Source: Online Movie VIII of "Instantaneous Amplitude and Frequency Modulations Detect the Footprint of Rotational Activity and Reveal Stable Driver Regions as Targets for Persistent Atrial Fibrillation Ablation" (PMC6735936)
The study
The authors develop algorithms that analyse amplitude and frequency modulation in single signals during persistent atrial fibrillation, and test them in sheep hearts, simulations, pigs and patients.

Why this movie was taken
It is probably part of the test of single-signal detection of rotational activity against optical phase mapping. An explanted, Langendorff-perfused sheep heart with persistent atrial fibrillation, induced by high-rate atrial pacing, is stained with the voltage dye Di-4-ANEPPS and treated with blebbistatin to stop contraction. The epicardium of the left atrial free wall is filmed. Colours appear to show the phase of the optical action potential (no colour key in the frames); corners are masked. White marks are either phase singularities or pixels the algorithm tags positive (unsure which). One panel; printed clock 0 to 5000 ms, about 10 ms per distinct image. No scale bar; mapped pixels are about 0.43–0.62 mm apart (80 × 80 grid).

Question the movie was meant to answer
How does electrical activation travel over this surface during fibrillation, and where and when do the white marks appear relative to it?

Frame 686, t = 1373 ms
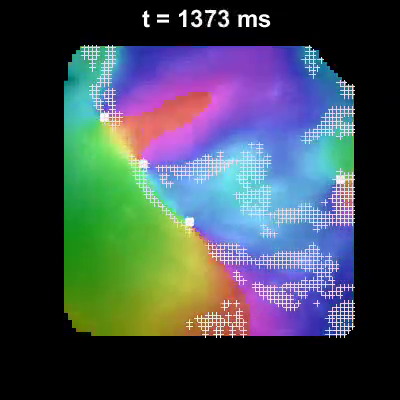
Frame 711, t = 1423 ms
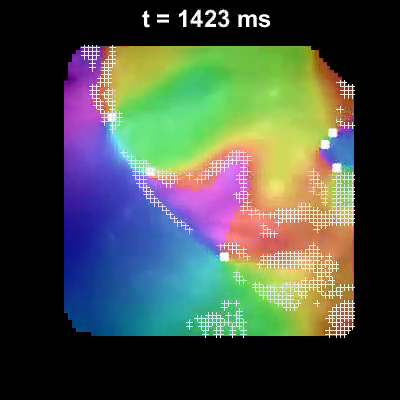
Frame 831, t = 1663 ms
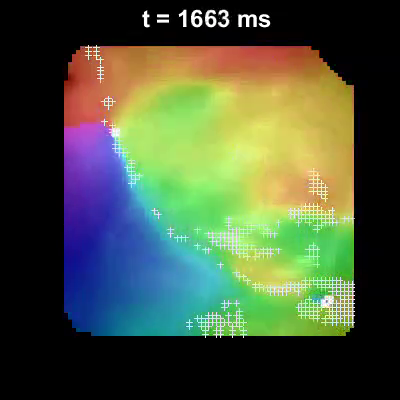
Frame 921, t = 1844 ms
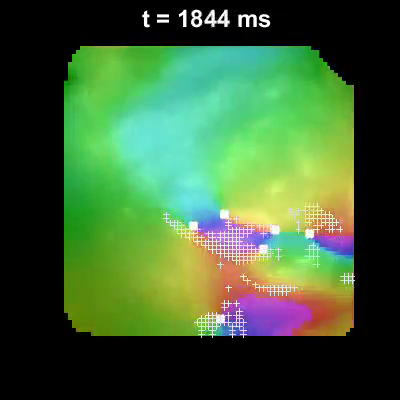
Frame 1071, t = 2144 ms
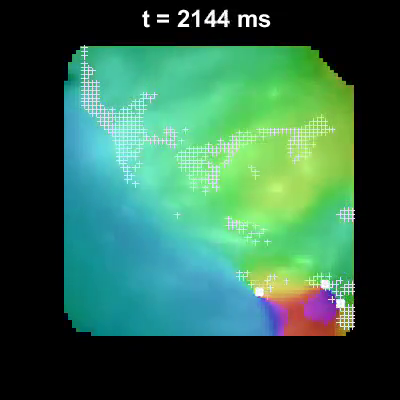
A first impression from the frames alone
An elongated early patch recurs at the same site and with the same long axis; once it looks isolated from any incoming wave. Seen: a narrow streak running from lower left to upper right leads its neighbours at 1142, 1283, 1373 and 1423 ms, again at 1663 and 1713 ms, and at 2575-2715 ms. A similar streak appears at 431-571 ms. In most frames it joins the left side through the gap in the block, so a wave spreading along fibres explains it. At 1713 ms (frame 856), however, the leading patch is ringed by later phase on its left, top and right, and the gap is not visibly feeding it. Phase order was read from consecutive frames (3136-3146, 3397-3427 ms). Knowledge: a closed early contour on one surface can mean breakthrough from a deeper bundle or a focal discharge. Inference: a discrete muscle bundle may surface here and reseed the sheet beyond the block. The notes mention breakthrough only in passing and do not treat the site as recurrent.

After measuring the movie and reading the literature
A recurring early patch beyond a block line
In one recording of a fibrillating sheep atrium, a tilted strip of tissue beyond a line of slow conduction leads its neighbours on 19 of 36 beats, and on 3 of 38 beats its far end looks early and fully surrounded by later tissue, though whether a deeper muscle bundle feeds it was not tested.

What cannot be tested comes first. The movie gives filtered phase in 10 ms display steps from one surface, so neither raw upstrokes nor the deep wall can be examined. The claims below concern one movie of one sheep.

A line of slow conduction or block crosses this left atrial appendage. The first reader noticed that a narrow patch beyond its upper part keeps leading its surroundings. I decoded colour to phase, with the upstroke at the magenta-to-red wrap as in the paper's key, and built time maps for 38 beats.

The patch is real. An oblique strip, rising to the right, leads both flanks by more than 3 ms on 19 of 36 beats, and fails to on 17. It is usually a tongue open to the left, as fast conduction along fibres fed through the gap would give.

On 3 of 38 beats (1247, 1502, 2622 ms) its far end is an early minimum enclosed by later tissue at all three phase levels, 5 to 17 ms deep. These levels come from one phase trace and are not independent. None of eight simulated continuous waves through a gap produced such closure, while a strong planted breakthrough was recovered and a weak one mostly lost. The simulation left out amplitude loss and irregular cycles. On two of the three beats the top edge is only about 1 ms later than the patch, so entry from above remains possible.

The reader's key frame, 1713 ms, does not support breakthrough: its ring is about 4 ms deep, in diastolic phase, and the following upstroke is barely enclosed. Nor does slow crossing explain enclosure well. Crossing takes longer on five beats when the gap lags the patch (median 42 against 14 ms), but both measures share the gap time, and beats 1119, 1372 and 3782 cross about as slowly without deep enclosure.

The same detector flags enclosed minima in both other movies measured. It finds the published Movie VII breakthrough at 1690 ms but misses those published in Movie VIII.

I judge a fast oblique strip likely and transmural breakthrough on three beats somewhat less than even. The movie is probably Online Movie IX, sheep 5; its only assigned figure, XVII B, shows an undiscussed oblique negative island near the strip. Breakthroughs in other sheep are reported there and linked to intramural scroll waves, and models tie breakthroughs to layer dissociation. This is a modest new case of a known kind.

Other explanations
1. Surface wave through the gap, with gap timing distorted by low amplitude or double potentials near block (about 0.35). For: open tongue on most beats; phase singularities beside the gap on enclosed beats; most depths under the 10 ms display step; 1502, the deepest (17.4 ms at the wrap but 8.7 and 6.9 elsewhere), has about 54 ms across the line and is most exposed to phase mixing. Against: similar depths at three levels on 1247 and 2622; simple blur does not make it (0 of 8).
2. Entry from above or outside the field (about 0.15). For: patch is near the top edge; on 1247 and 1502 the edge at (37,1) is only about 1 ms later than the patch; 2489 is earliest at (35,4) with no closure. Against: 2622 has a 14 ms difference.
3. Focal automatic discharge (about 0.05). Against: on most beats the patch follows the left side with the shared rhythm (median cycle 135 ms). Not excluded directly.
4. Display, hue or anatomical brightness artefact (about 0.05). Against: hue was used, and the lead is absent on 17 of 36 beats.

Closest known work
Nearest opened: PMC6735936 (source; opened by passages and figures). Same: breakthroughs on the same kind of preparation, one turning into figure-of-eight reentry. Differs: other sheep, no recurring oriented strip described.
PMC7047215 (opened by passages): 3D human atrial model testing whether epicardial fibrosis alone dissociates the epicardium from endocardial bundles and raises breakthroughs. Same mechanism class; model rather than sheep optical data.
PMC11584087 (opened by passages): bilayer left atrial model in which disconnected regions promote breakthroughs; it cites earlier 'repetitive nonrandom breakthroughs', so repetition is a known idea.
PMC3890002 (not opened): lists de Groot 2010 on epicardial breakthrough.
Classic sheep work on breakthrough and pectinate muscles: recalled only, not found by search.
Left as new: only this instance, one strip in one 5 s movie, usually open to the left and enclosed on 3 of 38 beats.

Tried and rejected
Frame 856 as key evidence: rejected. Slow crossing as a sufficient trigger: not supported. Plain blur plus Hilbert as the cause: 0 of 8 simulations, with the limits stated. First simulation lacked a positive control and was replaced. One multi-movie run returned nothing, probably a timeout, and was split (then 32-34). Very large prominences (>40 ms) in a check sit at phase breaks and were not counted. Detector missed the published Movie VIII breakthroughs. Movie V was viewed, not measured.

